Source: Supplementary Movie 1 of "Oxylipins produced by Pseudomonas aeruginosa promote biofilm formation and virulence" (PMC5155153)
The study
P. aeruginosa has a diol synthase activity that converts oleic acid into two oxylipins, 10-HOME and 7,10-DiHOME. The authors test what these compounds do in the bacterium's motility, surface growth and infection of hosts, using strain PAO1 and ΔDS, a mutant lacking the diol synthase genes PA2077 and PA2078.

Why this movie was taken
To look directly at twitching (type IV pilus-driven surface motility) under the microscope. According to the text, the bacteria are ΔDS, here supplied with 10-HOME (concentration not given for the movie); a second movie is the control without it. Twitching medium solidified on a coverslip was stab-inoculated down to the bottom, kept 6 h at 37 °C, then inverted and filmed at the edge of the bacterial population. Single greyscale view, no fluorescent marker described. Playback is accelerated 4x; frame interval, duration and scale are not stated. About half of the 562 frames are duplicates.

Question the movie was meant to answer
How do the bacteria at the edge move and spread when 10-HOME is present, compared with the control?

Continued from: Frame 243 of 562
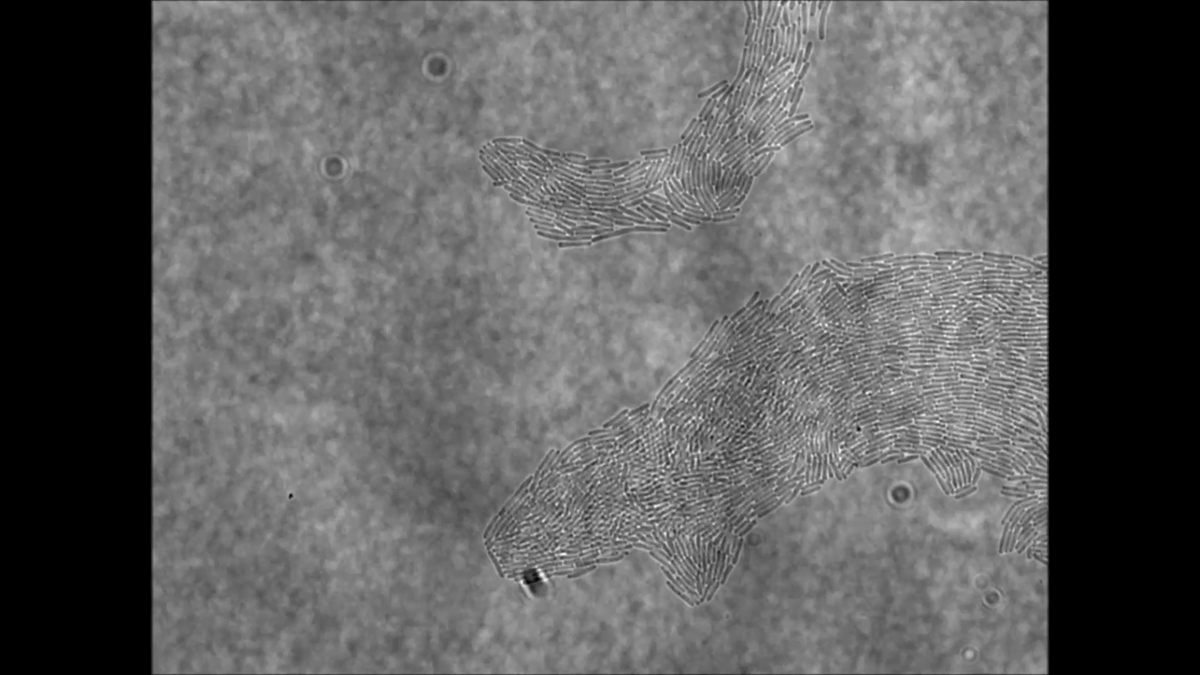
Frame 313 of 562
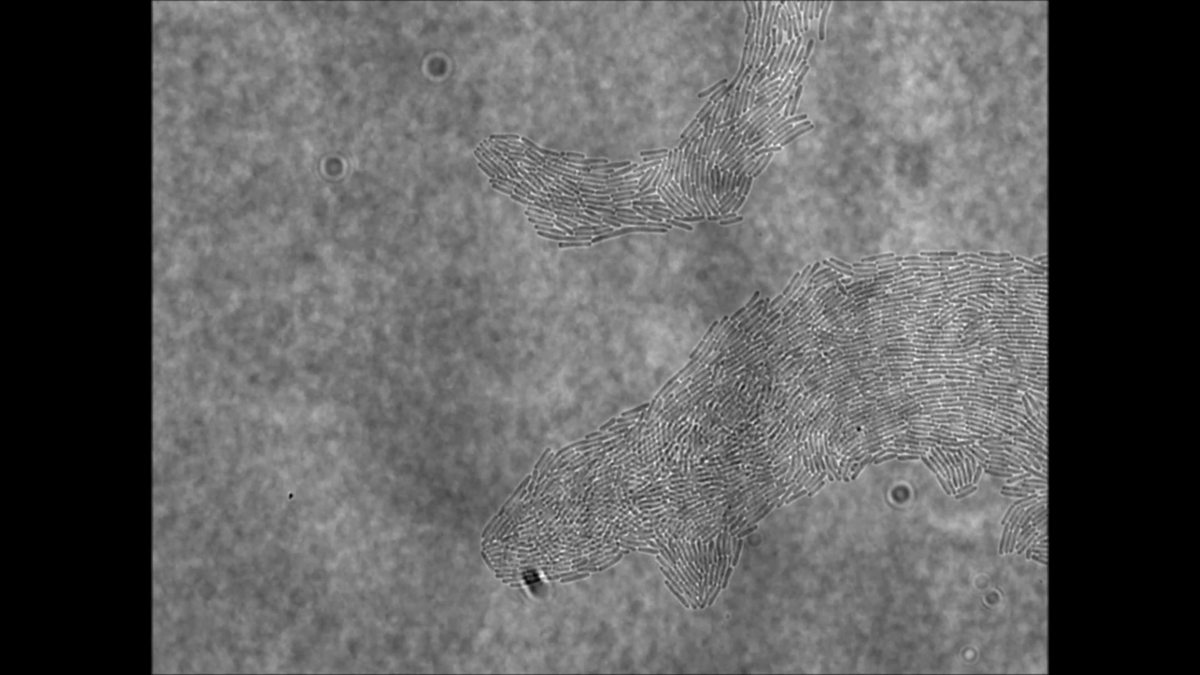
Cells extend both rafts again while forward streaming continues behind them. The narrow raft's tip gains about half a cell width or slightly more, and at the lower outer corner of its bend an edge rod slides outward pole-first but stays attached. Movement along the cell's long axis is what type IV pilus retraction at a pole would produce, though a push from crowded neighbours is possible.

The broad raft's blunt end gains nearly one cell width and becomes more rounded, with fewer rods clearly lying across its lower part. Those caps therefore seem to be temporary arrangements that neighbours can displace. The side bud creeps out by more than half a cell width, so its earlier stillness was a pause rather than an arrest; the capped palisade still has not moved.

In the rear half, files inside the outer flank slip forward by nearly half a cell length and carry the swirl along with them, so this packing fault travels with its cells instead of blocking them. The steep rods beneath the shoulder keep their place, in a corner where the flow is slow. Again, no cell disperses.

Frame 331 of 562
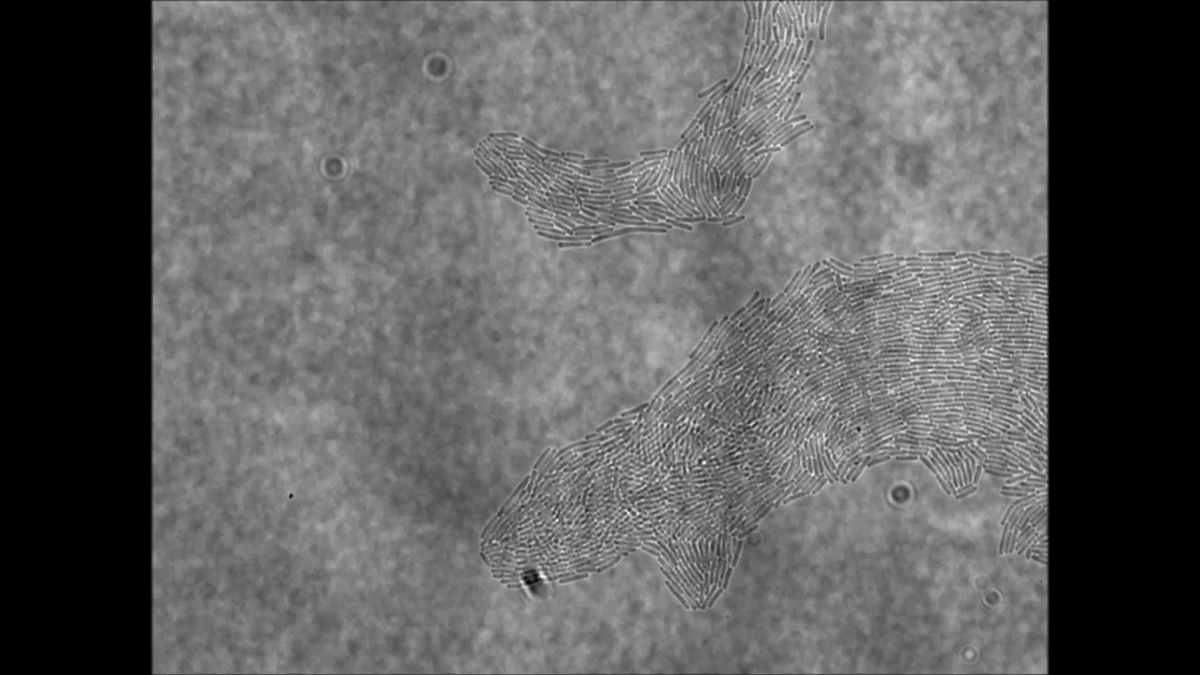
The broad raft keeps streaming inside while its borders hold. In the rear half, rods just within the upper flank slip toward the front by about half a cell width or slightly more, and deeper files move less, yet the rods lining the flank are not carried forward and the flank does not bulge. The swirl drifts forward with the files around it, whereas the steep rods beneath the shoulder stay where they are. The speed therefore falls from one file to the next, as it would if rim cells are held by the medium or by adhesion while inner cells slide past.

Growth of these cells is an unlikely cause: at ordinary playback rates this interval would last only a few seconds, too short for visible elongation. Pilus retraction by many cells fits better, though pressure from cells farther behind could contribute.

Gains at the edges are small: the narrow raft's tip and the blunt front creep by a fraction of a cell width, the bulge on the inner side of the bend by slightly more, while the side bud and capped palisade do not clearly advance. No cell leaves.

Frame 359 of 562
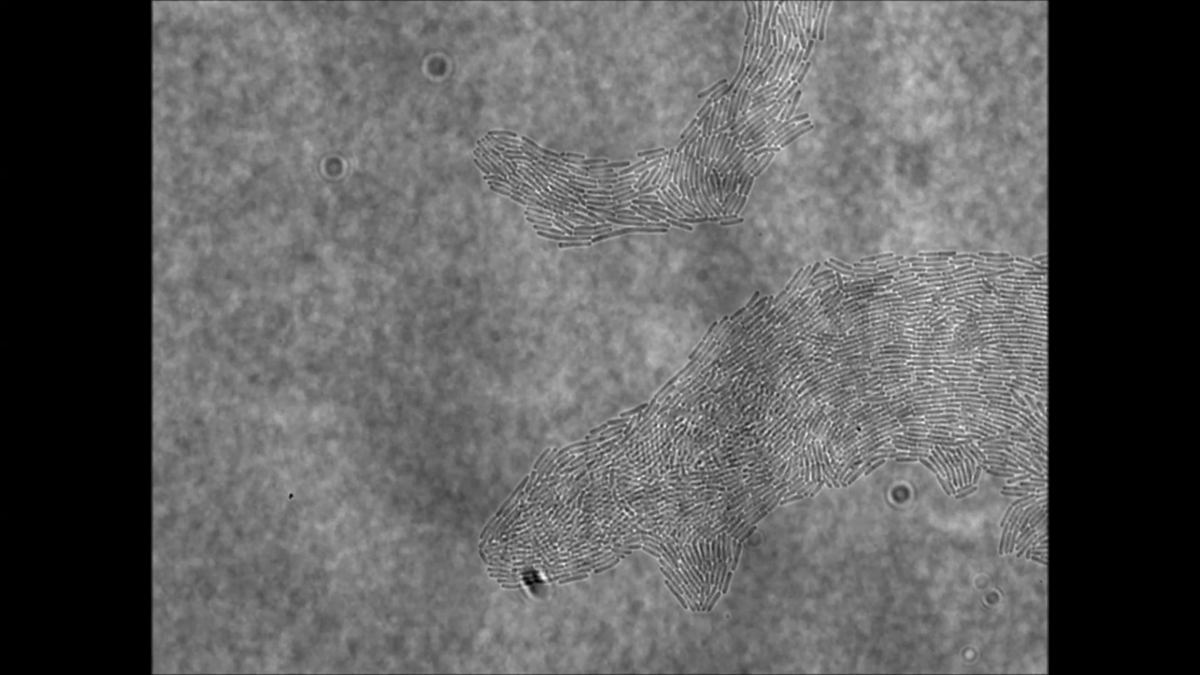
A cell in the narrow raft's stem makes the clearest single move so far: late in the interval a rod slides pole-first by about half a cell length alongside the stationary outer rod and closes the slit there. Such a fast slide along the long axis, into open space, is what retraction of polar type IV pili would produce, with a push from behind as an alternative. The loosened contact was therefore repaired by a neighbour moving in.

In the broad raft's rear half, files slip forward by about one cell width while the upper flank and the capped palisade hold their places. The swirl is carried along, and its texture becomes more finely dotted, as if some rods there were shortened in view. Crowded cells may be tilting out of the layer where the files cannot pack straight, although a slight focus change could look the same.

The bulge on the inner side of the bend gains about half a cell width, the narrow tip about as much, and the side bud and blunt front less. At the narrow raft's bend, the edge rod that had slid outward now lies flatter along the flank, so it has not begun a new branch. Every cell stays in its raft.

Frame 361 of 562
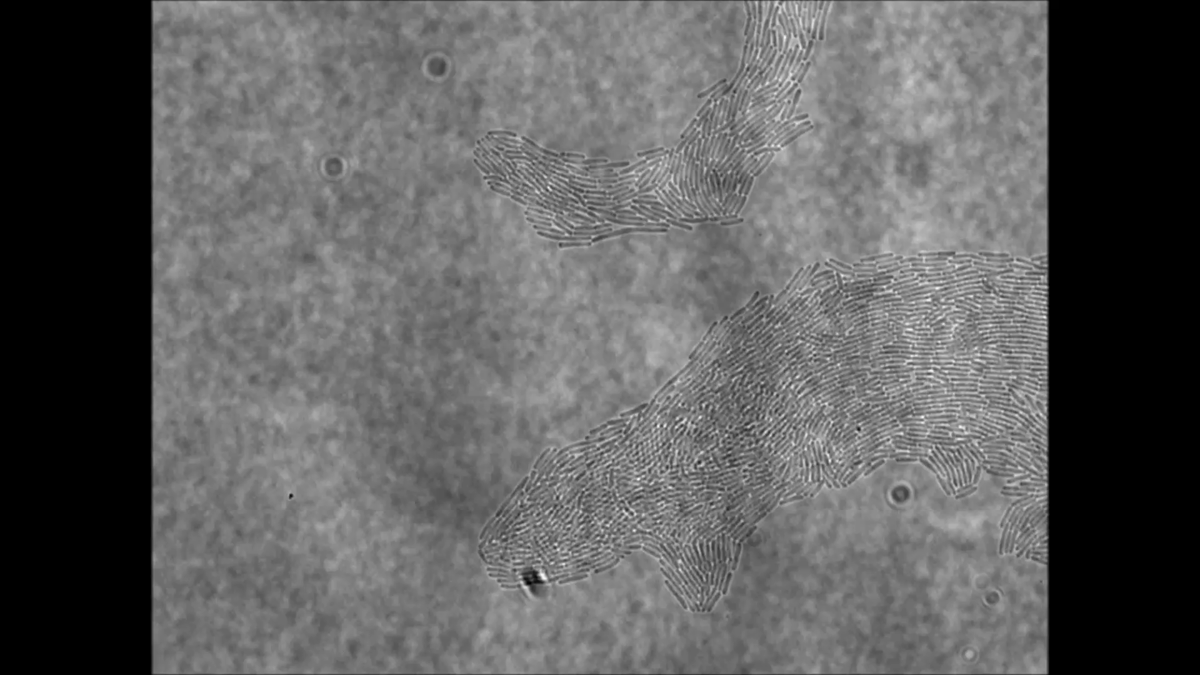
The rafts did not visibly advance or rearrange across these two frames, which hold at most one or two distinct moments. Both fronts, the side bud and the capped palisade keep their positions, and no cell leaves. The streaming inside the broad raft shows only over longer intervals; this brief stillness says nothing about whether individual pili are pulling.

The swirl in the rear half keeps its finely dotted texture while the files around it still show as full-length, sharply outlined rods. A focus change across the whole field would have altered those neighbours too, so this modestly favours my earlier suggestion that a few crowded rods have tilted out of the layer. Short cells, or a local unevenness in the medium above, could look the same. The patch neither spreads nor resolves here. Nothing here bears on the effect of 10-HOME.

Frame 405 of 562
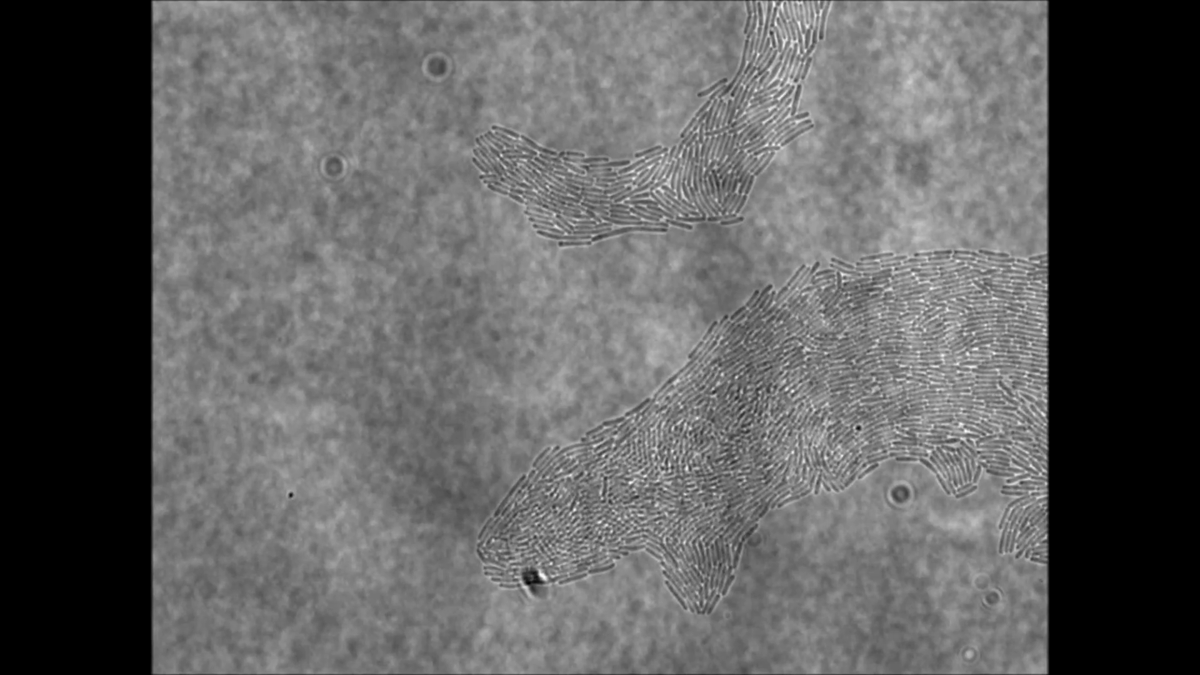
Cells inside the broad raft stream on toward the front, by more than one cell width in the files just within the outer flank, and the margins gain ground too. The bulge on the inner side of the bend pushes out by nearly one cell width. At the shoulder, a few parallel rods slide pole-first by up to about one cell width, and the upper flank farther back bulges by less than half a width: sideways pressure from streaming rods, perhaps with pilus pulling, can slowly widen the raft. The narrow tip turns from rounded to angular as a rod at its upper corner tilts outward. The side bud gains up to half a cell width, the blunt front less, and the capped palisade stays put.

The dotted patch in the swirl gives way to full-length rods aligned with their neighbours, so crowded rods that had probably tilted seem to settle back into the layer as the fault dissolves. Near the end of the interval, bright dots appear through many files while the narrow raft's stem sharpens. Because this comes late and affects both rafts at once, a focus change explains much of it, unlike the earlier dots confined to the swirl. No cell disperses.

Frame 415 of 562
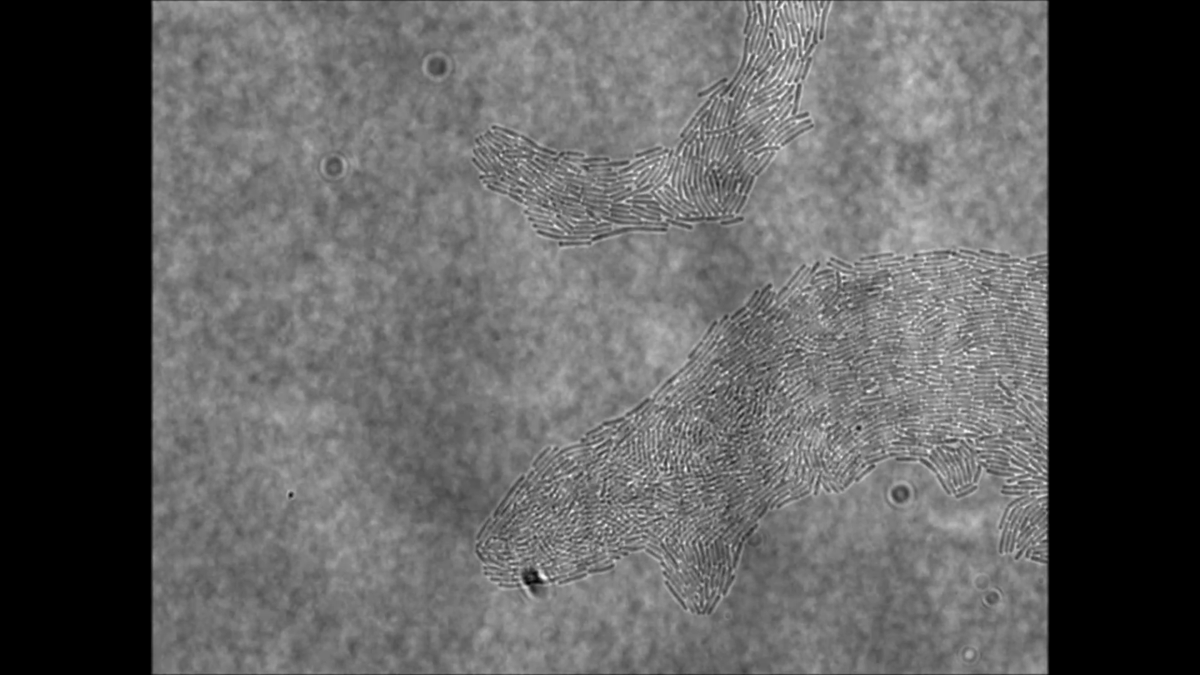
The rafts' outlines barely change over this short interval, which holds only a handful of distinct moments. The broad raft's blunt front gains at most a small fraction of a cell width. The shoulder rods that had slid out pole-first neither extend further nor withdraw, so their neighbours, or unseen matrix, probably still hold them at the base. The narrow tip keeps its angular corner, the side bud and capped palisade stay put, and no cell leaves.

Bright spots and rod outlines change again in both rafts, even where the rods at the margins hold their places. This supports a focus change as the source of that signal here. It does not account for the streaming: files inside the outer flank still slip forward by about a third of a cell width, in the same direction as before, and a blur would not carry cells one way. The still outline therefore hides continuing movement, but it cannot show whether pili are pulling or whether 10-HOME matters.

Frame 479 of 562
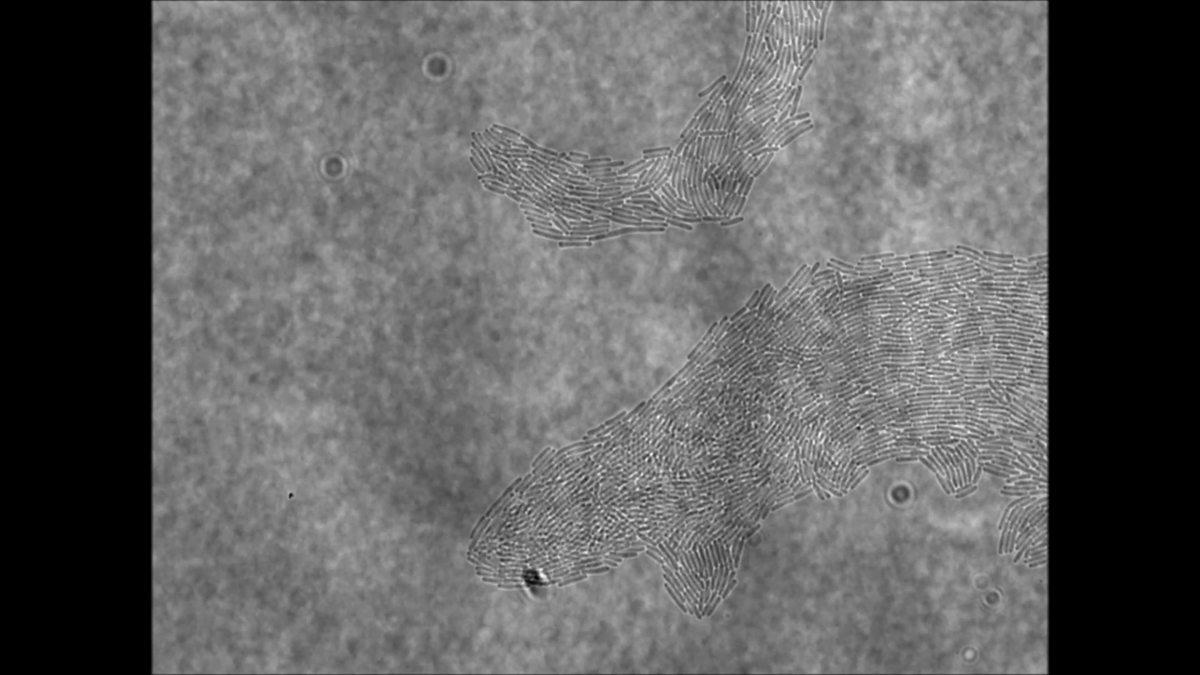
The broad raft's blunt front makes its clearest advance so far, creeping outward by more than one and a half cell widths and becoming more tapered as rods along its upper edge slide forward together. The gain builds gradually, without a sudden jump, while the files behind keep streaming forward, by about two cell widths near the outer flank. This fits many small, unsynchronised pilus retractions, helped by pressure from the cells arriving from behind. The side bud, the inner-flank bulge and the upper flank each move outward by roughly half to one cell width. At the narrow tip, by contrast, rods at the upper corner swing and slide outward by almost a cell width within a short burst late in the interval, keeping contact with their neighbours. The capped palisade stays put, so cells in the same raft progress unequally.

In the rear half, the bright dots fade early and full-length rods reappear in long, continuous files, although a steep rod beneath the shoulder persists. Because this texture returned across the field at once, a focus change explains it. Still no cell disperses; any role of 10-HOME needs the control.

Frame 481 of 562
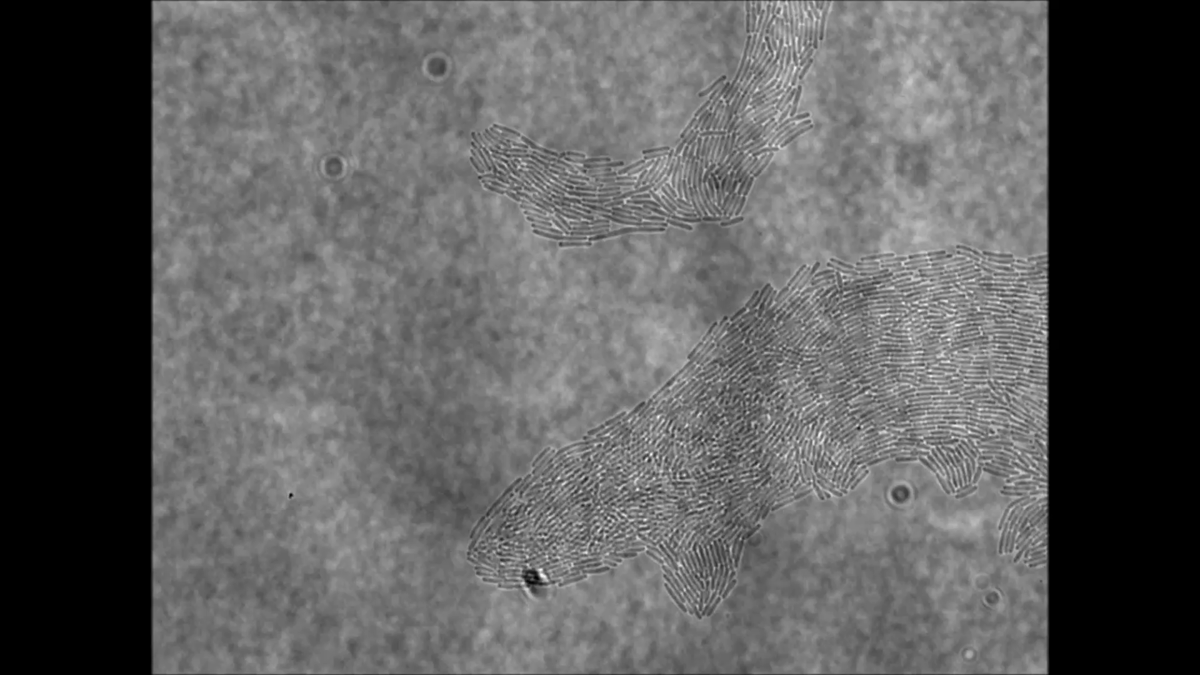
The rafts did not visibly advance or rearrange across these two frames, which hold at most one or two distinct moments. The blunt front keeps its newly tapered shape, so the cells that slid forward have not fallen back, and the surface ahead of them remains free of cells. The side bud, capped palisade and narrow tip also hold their positions. This fits slow creep but says nothing about whether individual pili are pulling.

Within the front half of the broad raft, the interior still looks short and dotted, while rods along the adjoining rim appear full-length and sharp. Because both are seen at the same moment and side by side, a focus change over time cannot explain the difference. Interior cells there probably overlap or tilt out of the layer under crowding, as I suggested early on, although shorter cells remain possible. Nothing here bears on the effect of 10-HOME.

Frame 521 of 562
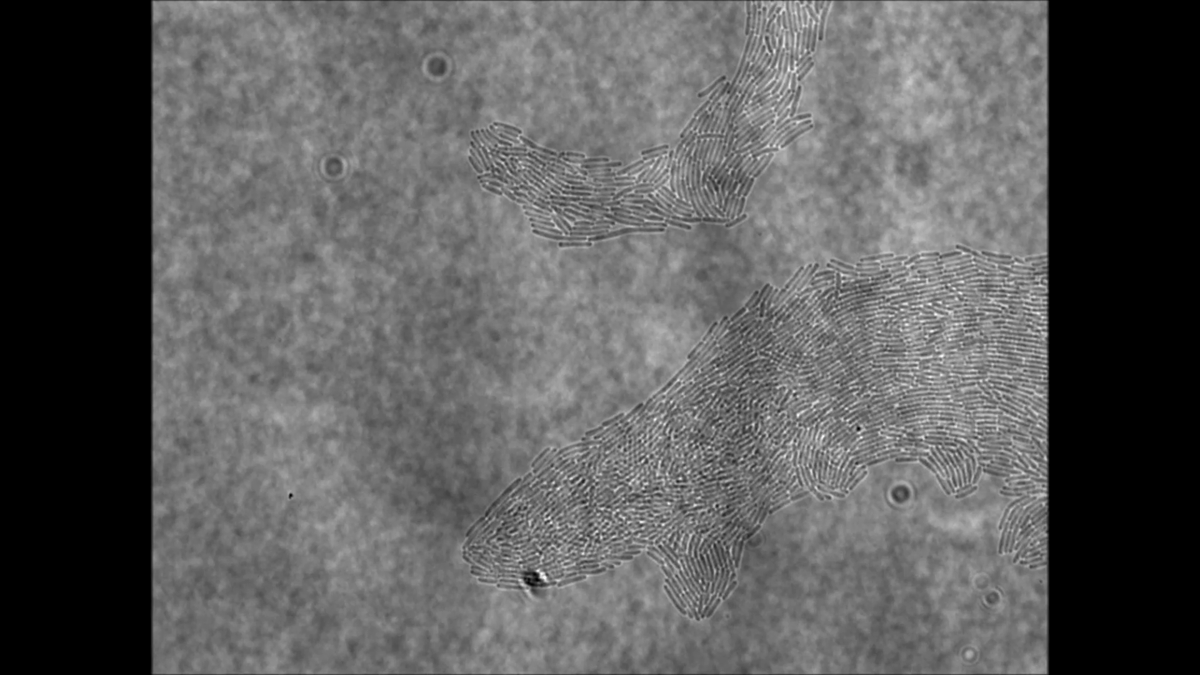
The broad raft's blunt front keeps advancing along its new taper: its leading rods creep outward by more than half a cell width and draw into a sharper point. The narrow tip, which made the larger gains early on, barely moves now, so the lead has passed from one raft to the other. Local cell arrangement probably matters here: rods along the taper lie close to the direction of advance, so polar type IV pili could pull them forward. Supply matters too, because cells in the broad raft's rear files still stream forward by about one cell width, whereas flow toward the narrow tip is weaker.

The side bud gains a fraction of a cell width at most, and the inner-flank bulge nearly stops. The upper flank stops widening, and the steep rod beneath the shoulder remains, so that packing fault survives the streaming past it. At the narrow raft's bend, the edge rod pivots slightly outward but stays attached, so it still has not started a branch. No cell disperses; only the control could link this behaviour to 10-HOME.

